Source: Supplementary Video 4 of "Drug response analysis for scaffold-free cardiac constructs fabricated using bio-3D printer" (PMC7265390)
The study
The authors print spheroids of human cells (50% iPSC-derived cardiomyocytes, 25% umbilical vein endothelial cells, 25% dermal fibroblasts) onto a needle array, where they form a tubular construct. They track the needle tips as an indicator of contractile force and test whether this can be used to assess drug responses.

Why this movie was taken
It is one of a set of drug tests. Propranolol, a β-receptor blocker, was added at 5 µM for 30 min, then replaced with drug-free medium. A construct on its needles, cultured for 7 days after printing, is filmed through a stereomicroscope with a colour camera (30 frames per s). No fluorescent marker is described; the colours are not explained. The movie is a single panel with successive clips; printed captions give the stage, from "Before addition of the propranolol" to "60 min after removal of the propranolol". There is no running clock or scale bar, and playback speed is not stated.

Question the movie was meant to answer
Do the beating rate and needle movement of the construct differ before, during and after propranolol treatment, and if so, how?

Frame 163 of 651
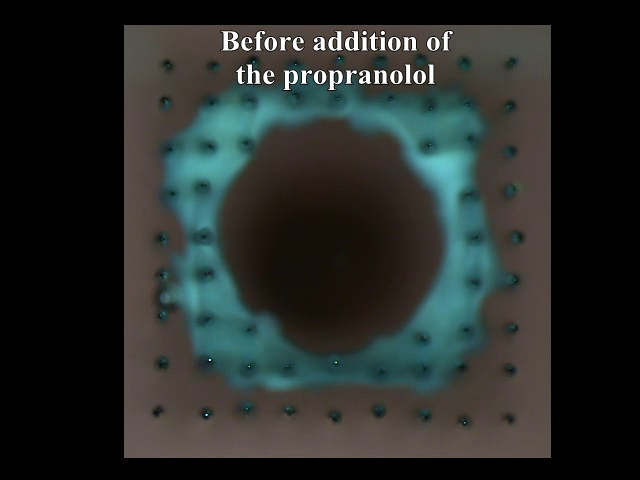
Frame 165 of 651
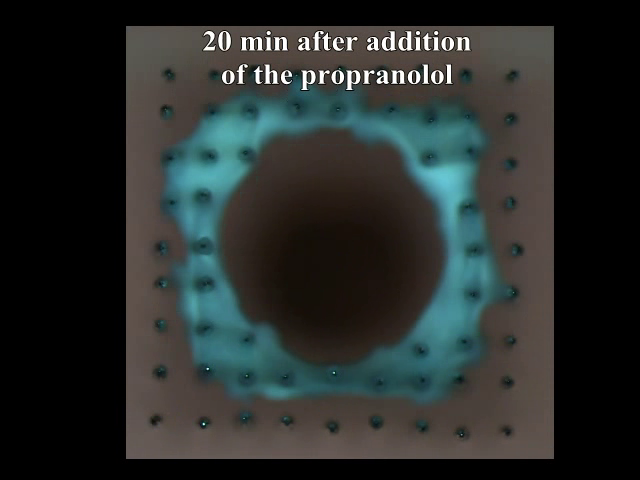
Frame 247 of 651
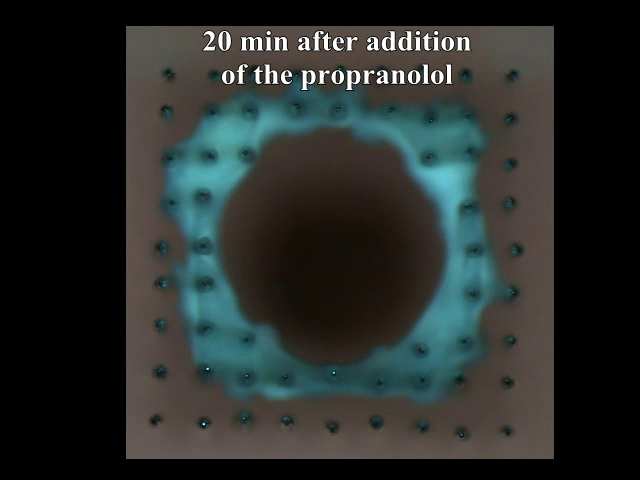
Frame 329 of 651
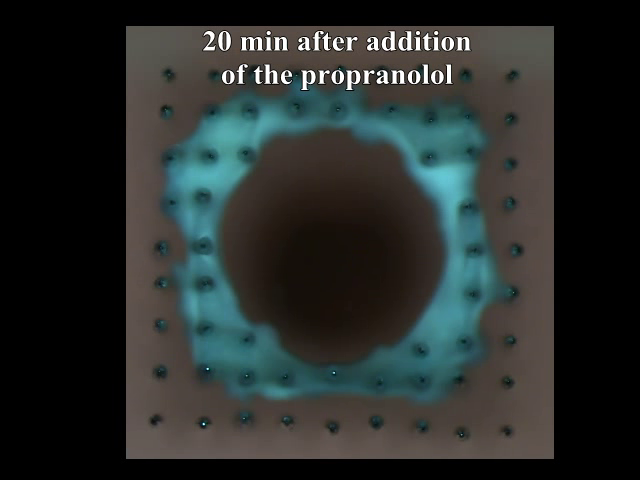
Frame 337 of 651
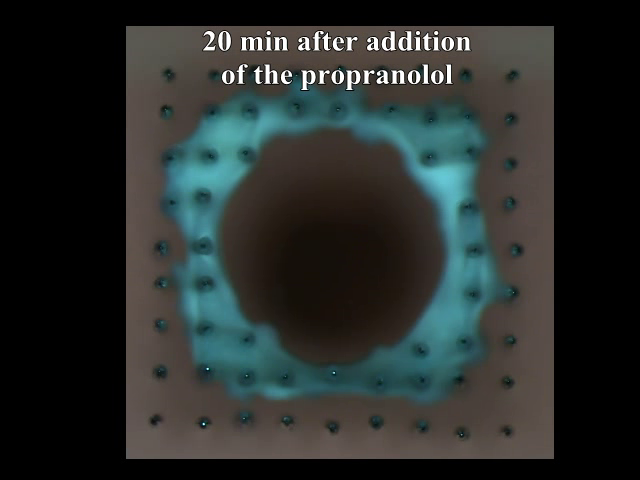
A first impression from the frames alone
A β-blocker given without agonist leaves no visible beat anywhere in the ring. At 20 min in 5 µM propranolol no needle, margin segment or strand twitches for about 5.8 s, against about 65 beats per minute before; beating is back at 20 min of washout. Loss of basal β-receptor tone is usually expected to slow spontaneous iPSC-cardiomyocyte beating rather than stop it. Complete silence therefore suggests direct block of sodium or other channels, an unusually strong dependence of these immature pacemaking cells on basal cAMP, or conduction failure in a marginally coupled tissue where cardiomyocytes are only half of the input cells. The absence of even a local beating patch argues against simple fragmentation into independent islands. The mechanism is inference; the clip is short and there is one construct with no vehicle control, so very rare or very weak beats remain possible.

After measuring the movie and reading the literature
Propranolol alone silences a printed heart-tissue ring
Twenty minutes into the beta-blocker propranolol, one printed ring of human heart cells shows no visible beat for about 5.6 seconds and beats again after washout, which the authors already plot as a flat trace.

What comes first is what is missing. There is one filmed ring, 5.6 s in drug, no vehicle clip, and no voltage, calcium, pacing or enantiomer test. The film can show that visible beating is absent; it cannot say why, or whether the cells are electrically silent.

The absence is real. The ring pulls on its needles five times before the drug, about 64 per minute, not at all after 20 minutes in 5 uM propranolol, and five times in each washout clip. In drug the best match to a normal beat is 0.11, no better than its upside-down copy at 0.14; after washout it is 0.74 and 0.69, so recovery is incomplete by this measure. Cut into eight sectors, 8 of 8 beat before and after and 0 of 8 beat in drug beyond noise. Normal motion warped into the drug frames at 20% is read back as 0.20, so a ring-wide beat of that size would have shown.

Two results limit the claim. Single tissue blocks are too noisy: 115 of 189 reach half a beat in drug, but 118 do with the sign reversed. A small patch could therefore still twitch, and the first reader's "anywhere" is too strong. Also, in the doxorubicin movie I find weak regular peaks at 72 h where the authors plot a flat line, so a flat needle trace need not mean full arrest.

No other movie has propranolol. Cooling to 27 C leaves about 21 beats per minute, and blebbistatin addition leaves beating, which argues against a handling pause but does not replace a vehicle control. Untreated constructs can pause about 3 s, so very slow beating remains open.

The authors already plot this: Figure 6d is flat, and Figure 6e averages about 0.15 over three constructs. The text says only "decreased dramatically" and credits beta-receptor block.

The first reader argued that beta-block should slow, not stop, such cells. That is too strong: in PMC6231908, propranolol without agonist slowed every donor and left a single beat in one of six shown. Island-type conduction failure is unlikely on the sector result. Channel block stays possible, but 5 uM left the paced upstroke of control cells unchanged. Basal tone against channel block (45% and 35%, my estimate) is unresolved.

Verdict: a true, reversible loss of visible beating in one ring, already in the source paper; the mechanism is untested. Minutes-long calcium imaging with pacing, a vehicle control and R-propranolol would decide it.

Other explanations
1. Direct sodium or other channel block (about 35% as main target). For: 5 uM propranolol reduces late sodium current in LQT3 iPSC-cardiomyocytes even with G proteins inhibited. Against: in paced control cells upstroke (30.2 to 36.2), amplitude and APD90 did not fall significantly; spontaneous pacing was not tested there.
2. Very slow beating rather than arrest (about 35%, as the form of the effect). For: untreated constructs pause about 2.9 s (Video 1; also 27 C in Video 2), and untreated traces in Fig. 7b beat about every 3 s. One longer pause could fill this clip. Against: this construct beat every 0.93 s before.
3. Weak beats, under about 20% of normal ring-wide, or a small local patch (about 15%). Checks do not exclude it. Video 6 at 72 h of doxorubicin warns of this: the paper says contraction ceased and plots a flat trace, yet I find 3 weak peaks about 2 s apart.
4. Conduction failure leaving islands (about 5%). Against: no octant beats. A patch smaller than an octant is untested.
5. Handling, cooling or medium-change pause (about 10%). Against: beats persist at 27 C at about 21/min and after blebbistatin addition. Isoproterenol is a weak control because it stimulates; no vehicle clip exists.
6. Freeze, defocus or codec artefact (about 3%). Against: frame noise normal, blebbistatin beats found, injected motion recovered.

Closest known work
PMC7265390 (source, opened): same experiment, already plotted as flat.
PMC6231908 (opened), the nearest independent paper: plated iPSC-cardiomyocytes from 27 donors, propranolol without agonist, vehicle controls, calcium flux. All donors slowed; one of six displayed was left with a single beat (1 uM according to the Fig. 4 caption). Differs: plated cells and calcium, not contraction of a co-cultured ring. Left as new: only that the octant-wide mechanical silence is measured here in a fused three-cell-type ring.
PMC7438478 (opened): 5 uM propranolol, receptor-independent late sodium block in LQT3 cells, little change in paced control action potentials; no arrest in the passages read.
PMC13464303 (opened): isoproterenol plus 1 uM propranolol differed from untreated (P=0.005), with text that the basal rate was markedly reduced; agonist and neurons were present.
PMC7290967, PMC7033479, PMC5618030, PMC7645446 (searched in full text): no match for propranolol.

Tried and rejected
Frozen or repeated frames: none. Hidden ring-wide beat: at noise. Regional beat: 0 of 8 octants above its sign-inverted noise by a meaningful margin. Per-block silence: tried and withdrawn, since noise alone gives half-beat matches in most blocks. Correlation with the beat train as a test: weak, because chance lags already reach 0.32, so my earlier 10-15% detection limit is raised to about 20%. The 3 "peaks" picked in the drug clip are irregular and at noise level. Doxorubicin movie as a positive control for weak beats: used with caution, since its 72 h peaks disagree with the paper's flat trace. The pacing part of Video 1 was not split into 1 and 2 Hz by my clip detection and is not used as a count.

